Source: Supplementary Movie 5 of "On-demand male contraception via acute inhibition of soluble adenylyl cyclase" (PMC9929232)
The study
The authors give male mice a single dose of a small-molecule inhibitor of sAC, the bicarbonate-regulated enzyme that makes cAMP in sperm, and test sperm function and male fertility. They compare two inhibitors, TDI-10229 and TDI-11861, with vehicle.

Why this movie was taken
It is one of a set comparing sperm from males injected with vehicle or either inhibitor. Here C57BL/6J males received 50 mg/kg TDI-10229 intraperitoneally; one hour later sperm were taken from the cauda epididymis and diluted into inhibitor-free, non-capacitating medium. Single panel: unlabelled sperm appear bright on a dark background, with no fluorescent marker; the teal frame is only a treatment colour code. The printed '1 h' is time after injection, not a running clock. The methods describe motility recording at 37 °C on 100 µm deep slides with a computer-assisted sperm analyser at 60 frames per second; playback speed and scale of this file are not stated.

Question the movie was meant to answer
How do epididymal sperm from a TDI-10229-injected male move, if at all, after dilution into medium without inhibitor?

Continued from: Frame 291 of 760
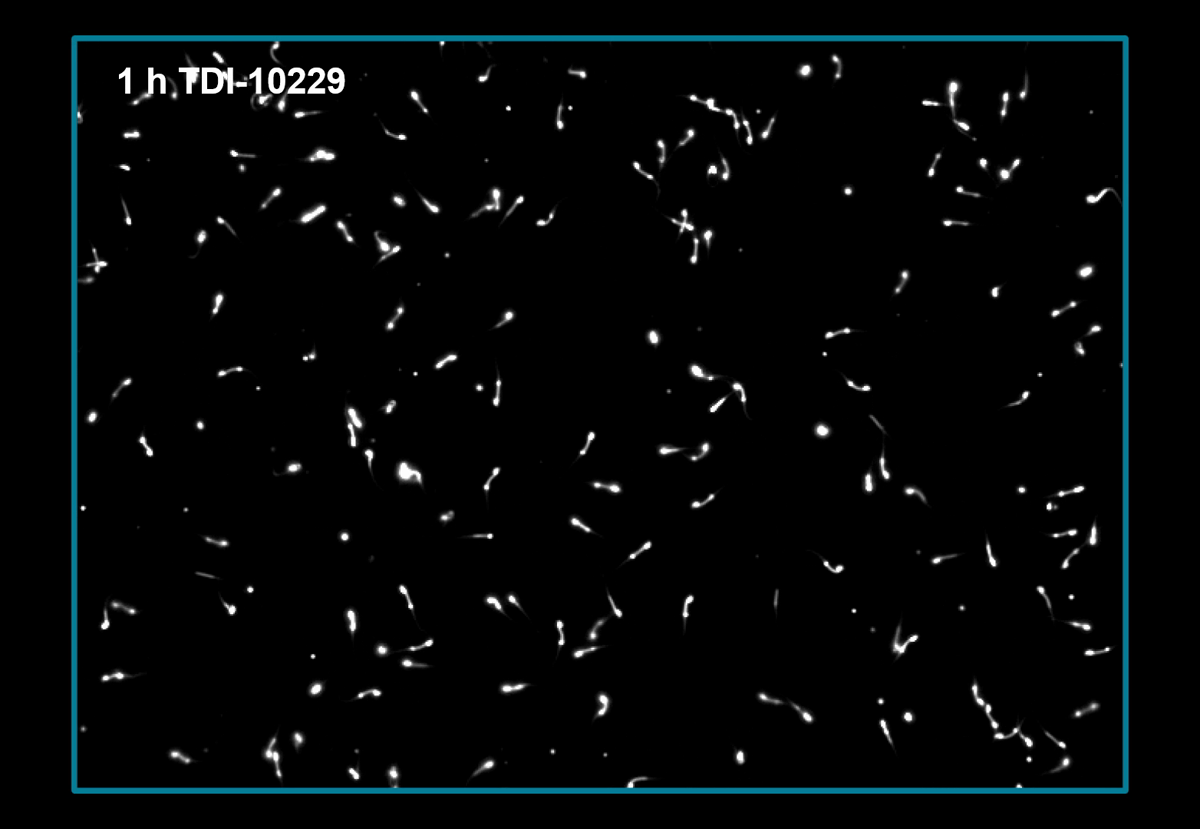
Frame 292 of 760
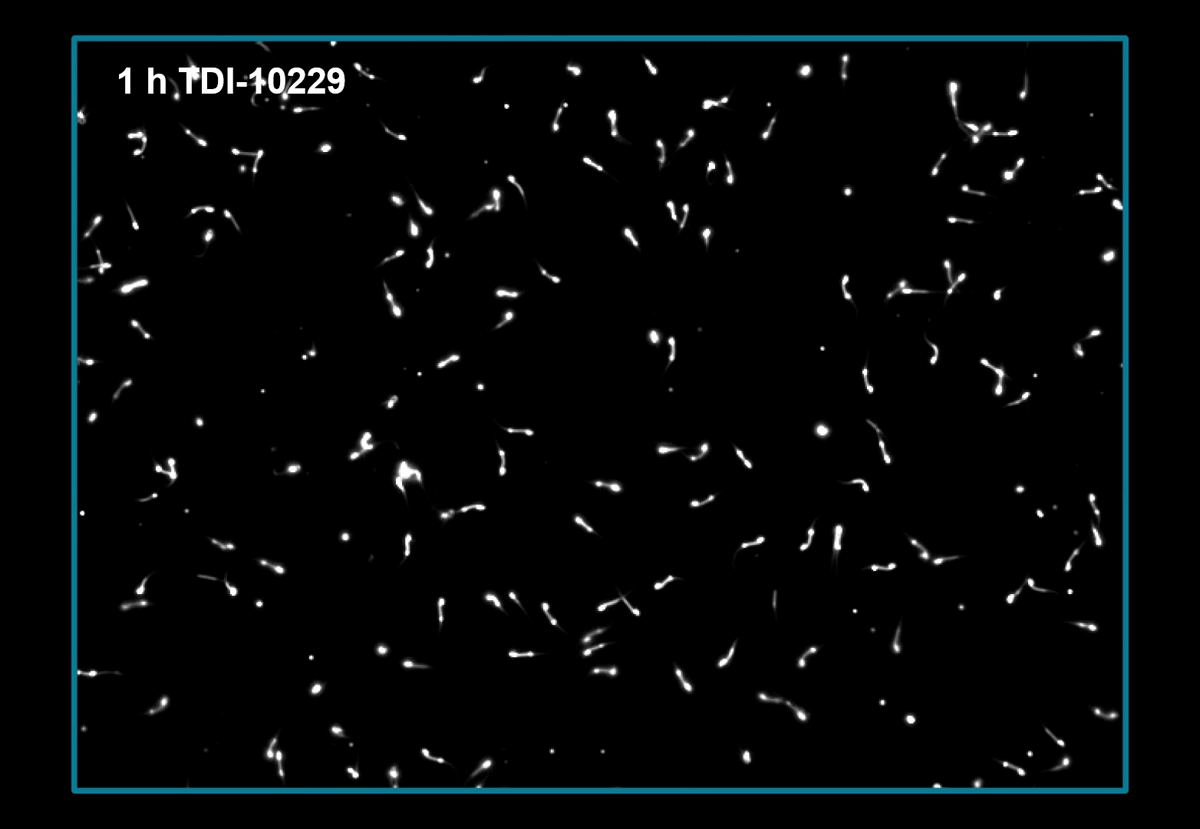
The swimmers have not surged: nearly every one changes place and heading in a single frame, too far for a flagellar stroke, so the recorded bout has probably restarted. The resets at frames 48 and 200, and at 140 and now, are both 152 frames apart, so the whole sequence probably repeats, and all the motility seen so far may be one brief bout.

Read as end against start, the sperm in the lower-right chain were not joined when the bout began. Swimming therefore brought them together, which argues against agglutination that was already there on release, though adhesion after contact remains possible. The sperm beside the bright clump is back too, so it leaves during the bout.

The low pair and several single cells keep place and shape, and the angle-tailed sperm keeps its distal segment where it was, as a tethered cell would. This remains consistent with sAC–cAMP–PKA signalling after TDI-10229 dilution, without measuring how long it lasts.

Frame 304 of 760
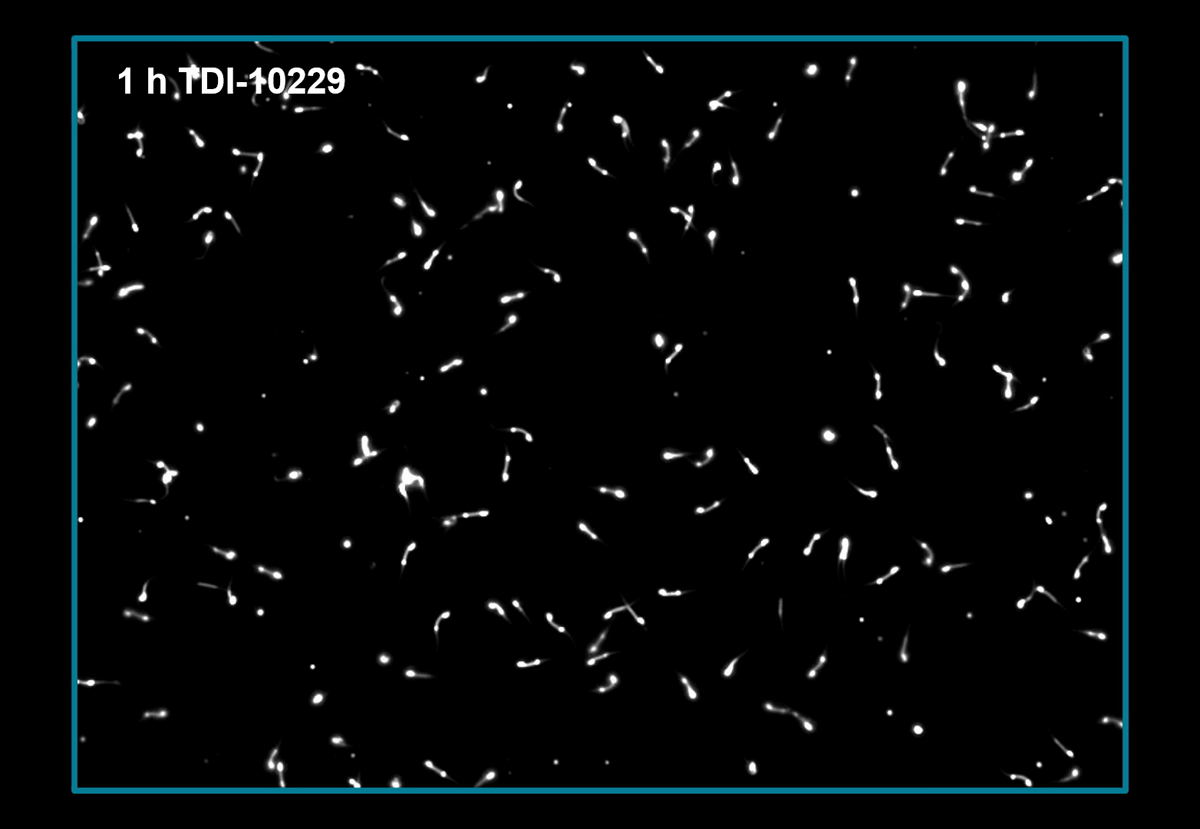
The motile sperm beat and travel for about eight frames, then nearly every swimmer returns toward its starting place in one step. Flagella cannot retrace their strokes together, and the accompanying outward spread of static cells matches the slightly enlarged restart seen at frame 152. Because this comes exactly 152 frames later, it supports a full repeat and adds no evidence that motility lasts.

Before the return, dyneins bend each midpiece at its own phase. Right of centre, the V-shaped pair parts and a third sperm enters the gap; below, two swimmers reach a stationary sperm. The angle-tailed sperm pivots its midpiece while its distal segment stays put, so its axoneme may still be weakly active although tethered, though a passive swing as a swimmer passes its head is possible.

Several swimmers return with midpiece bends different from those at frame 292, so the sequence restarts from a moment within a stroke of that one. The free swimming remains consistent with sAC–cAMP–PKA signalling after TDI-10229 dilution.

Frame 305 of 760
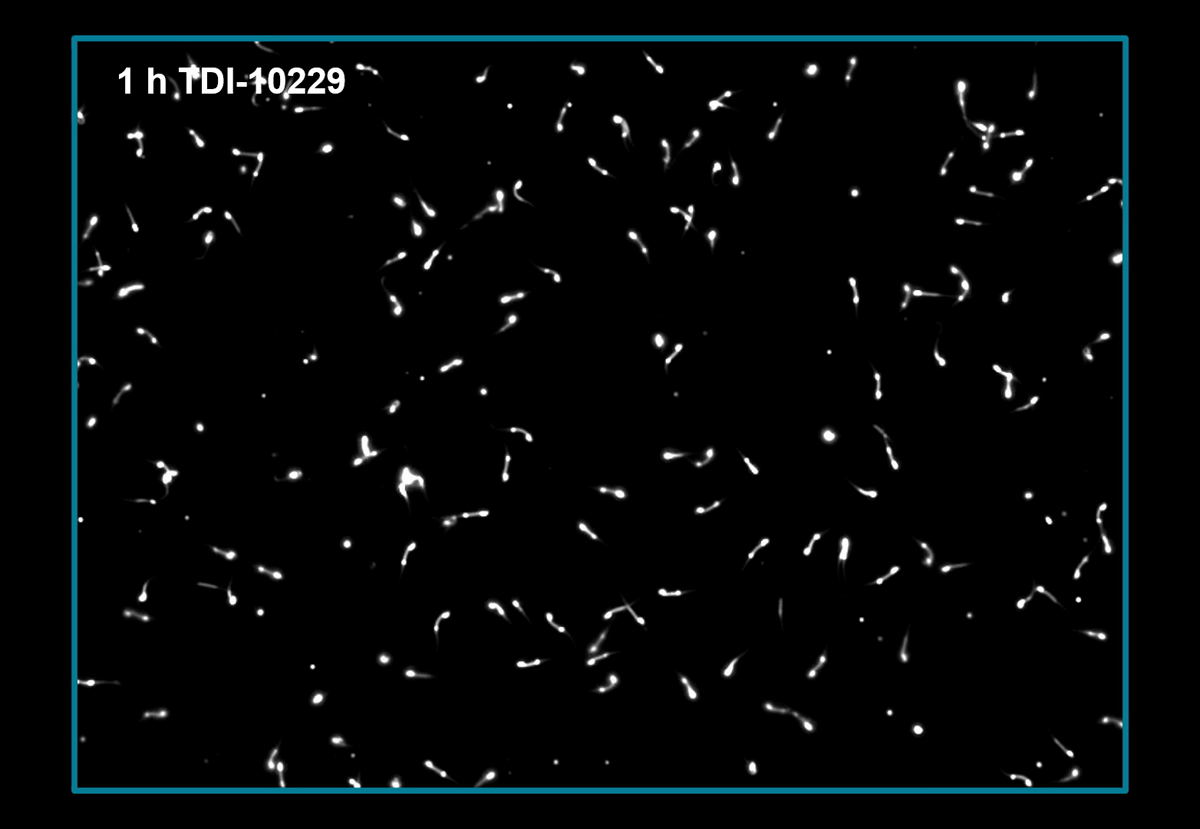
The sperm show no visible change over this step, and that stillness belongs to the picture rather than to their flagella: swimmers caught mid-stroke and tethered or static cells alike keep exactly the same positions and midpiece bends, as they would if both pictures were one image. Axonemes beating at independent phases could not all stop together within one frame, and a fall in cAMP or ATP would slow cells gradually and at different times. The same unchanged step appeared at frame 153, exactly 152 frames earlier, so this fits a full repeat of the sequence.

From one picture, motile and immotile sperm cannot be told apart, since an arched midpiece may be a passing stroke or a fixed bend. The case for sAC–cAMP–PKA signalling working after TDI-10229 dilution still rests on the one brief bout of swimming, and this step neither strengthens nor weakens it.

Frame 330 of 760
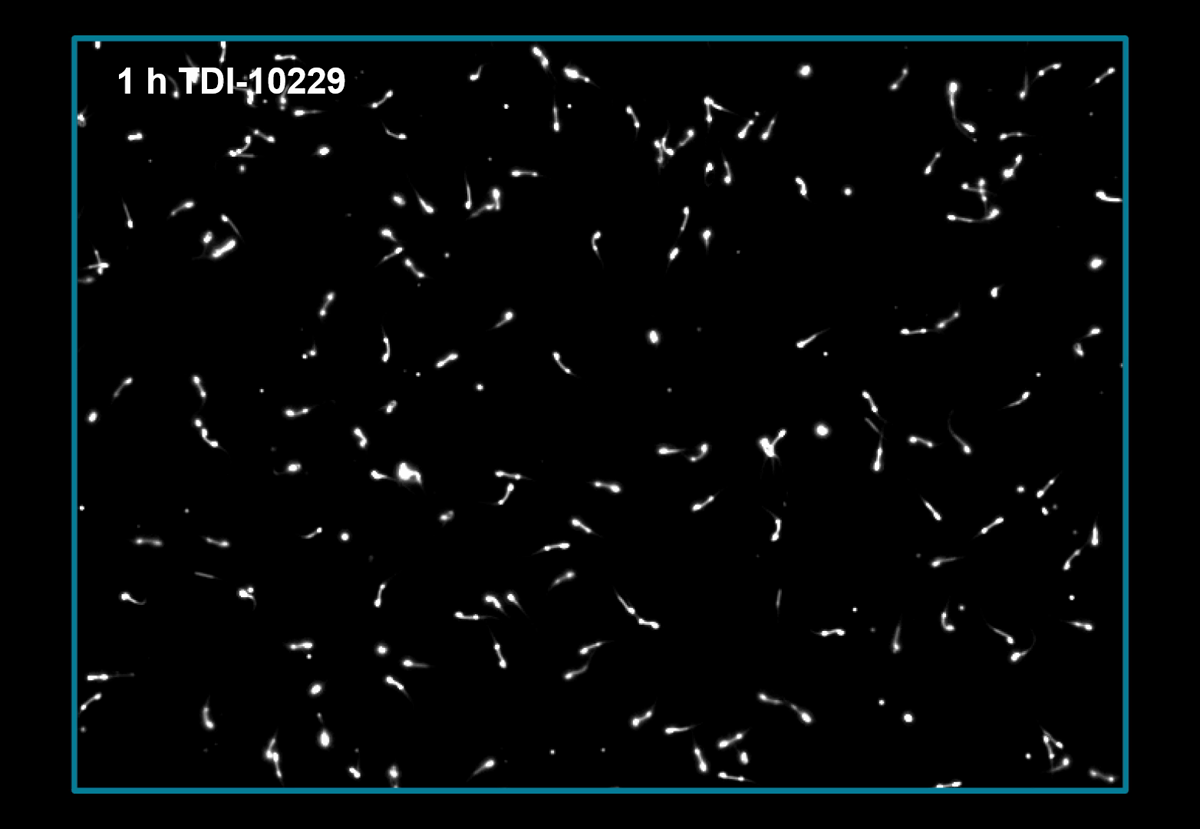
The flagella are propelling the motile sperm through the bout once more, and the clearest case here is continued forward travel. Right of centre, one sperm moves steadily down the field for about four midpiece lengths, while its midpiece tilts to one side, then the other, and finally swings nearly crosswise. Dynein-driven bends are therefore alternating, and each adds to travel instead of cancelling out, as expected with working sAC–cAMP–PKA signalling after TDI-10229 dilution.

Next to its path, two swimmers approach from different headings, run side by side, then close into a V and overlap by the end. Their contact forms through swimming; earlier passes showed them separating, so it is probably a brief crossing. The low pair and the touching pair near the centre stay put.

Until the last picture, image damage leaves broken traces where swimmers had been, and these are not immotile or clumped cells. As the same bout, it adds nothing on duration.

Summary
Mouse sperm swim when axonemal dyneins, powered by ATP, bend the flagellum. Bicarbonate-stimulated sAC makes cAMP, which acts through PKA to support a progressive beat. By frame 43, many sperm from the TDI-10229-injected male were travelling while about a third of the cells kept their place and midpiece shape, which excludes bulk flow. Alternating midpiece bends carried swimmers forward (frames 47, 90 and 195), one by about four midpiece lengths by frame 330. Some paths were fairly straight, but many curved steadily and several sperm swam most of a circle. Many contacts were transient, as cells met, crossed and parted (frames 152 and 199).

Jumps at frames 48, 140, 200 and 292, and the returns at 152 and 304, are restarts. The unchanged steps at 153 and 305 are repeated pictures, not pauses. The file repeats one 152-frame sequence five times, and each sequence replays the same bout of about 47 frames. All the evidence is therefore one brief bout, with no sign of motility rising or falling over time.

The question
Many sperm swim after dilution; some progress on a course, others circle, and a minority stay put. The static share, about 33% of cell-sized objects, resembles the companion vehicle movie (about 36%) and is far below the field taken one hour after TDI-11861 (about 83%). These are single fields, so they support recovery without measuring it. Without playback rate or scale, I cannot give speed or beat frequency, and replay hides duration. In other work, sperm lacking sAC only twitch (PMC11855772), and TDI-10229 leaves purified sAC in about 8 seconds at 37 °C, against about 390 seconds for TDI-11861 (PMC9554468). The swimming therefore fits sAC recovering as TDI-10229 dissociates. Incomplete inhibition before dilution would look the same. Neither cAMP nor inhibitor occupancy was measured here.

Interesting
First, circling is much commoner here than in the vehicle field: 14 of 42 tracked swimmers turned through more than half a circle, against 2 of 38, and their heads swing less from side to side. The difference between these fields is clear, but its cause is not. Mouse sperm circle when an asymmetric beat is not averaged by rolling, and in that work sparse rolling was unaffected by blocking or engaging cAMP- or calcium-driven responses (PMC4354980). A field taken 24 hours after TDI-11861 also shows circles. Preparation or the nearby glass could explain it as well as incomplete PKA recovery. Repeated fields, away from surfaces and with and without a membrane-permeable cAMP analogue, would help.

Second, some non-travelling sperm still beat: one pivots about its held head (frames 90–94), another turns on the spot, and an angle-tailed cell shifts its midpiece while its distal segment stays fixed (frame 242). They are probably tethered, so counting non-progressive cells could overestimate drug effect. I am fairly sure for the spinners and less for the angle-tailed cell, where a passing swimmer might push it. Non-stick slides, viability dye and high-speed imaging would test this.

Third, many cells carry a bright spot at the far end of the midpiece, probably a retained cytoplasmic droplet, found on most mouse cauda sperm in other work (PMC3796460). I am moderately confident of that identity, but any link to motility in this field is a guess. Phase contrast or membrane dye, with tracking of each cell, would test it.

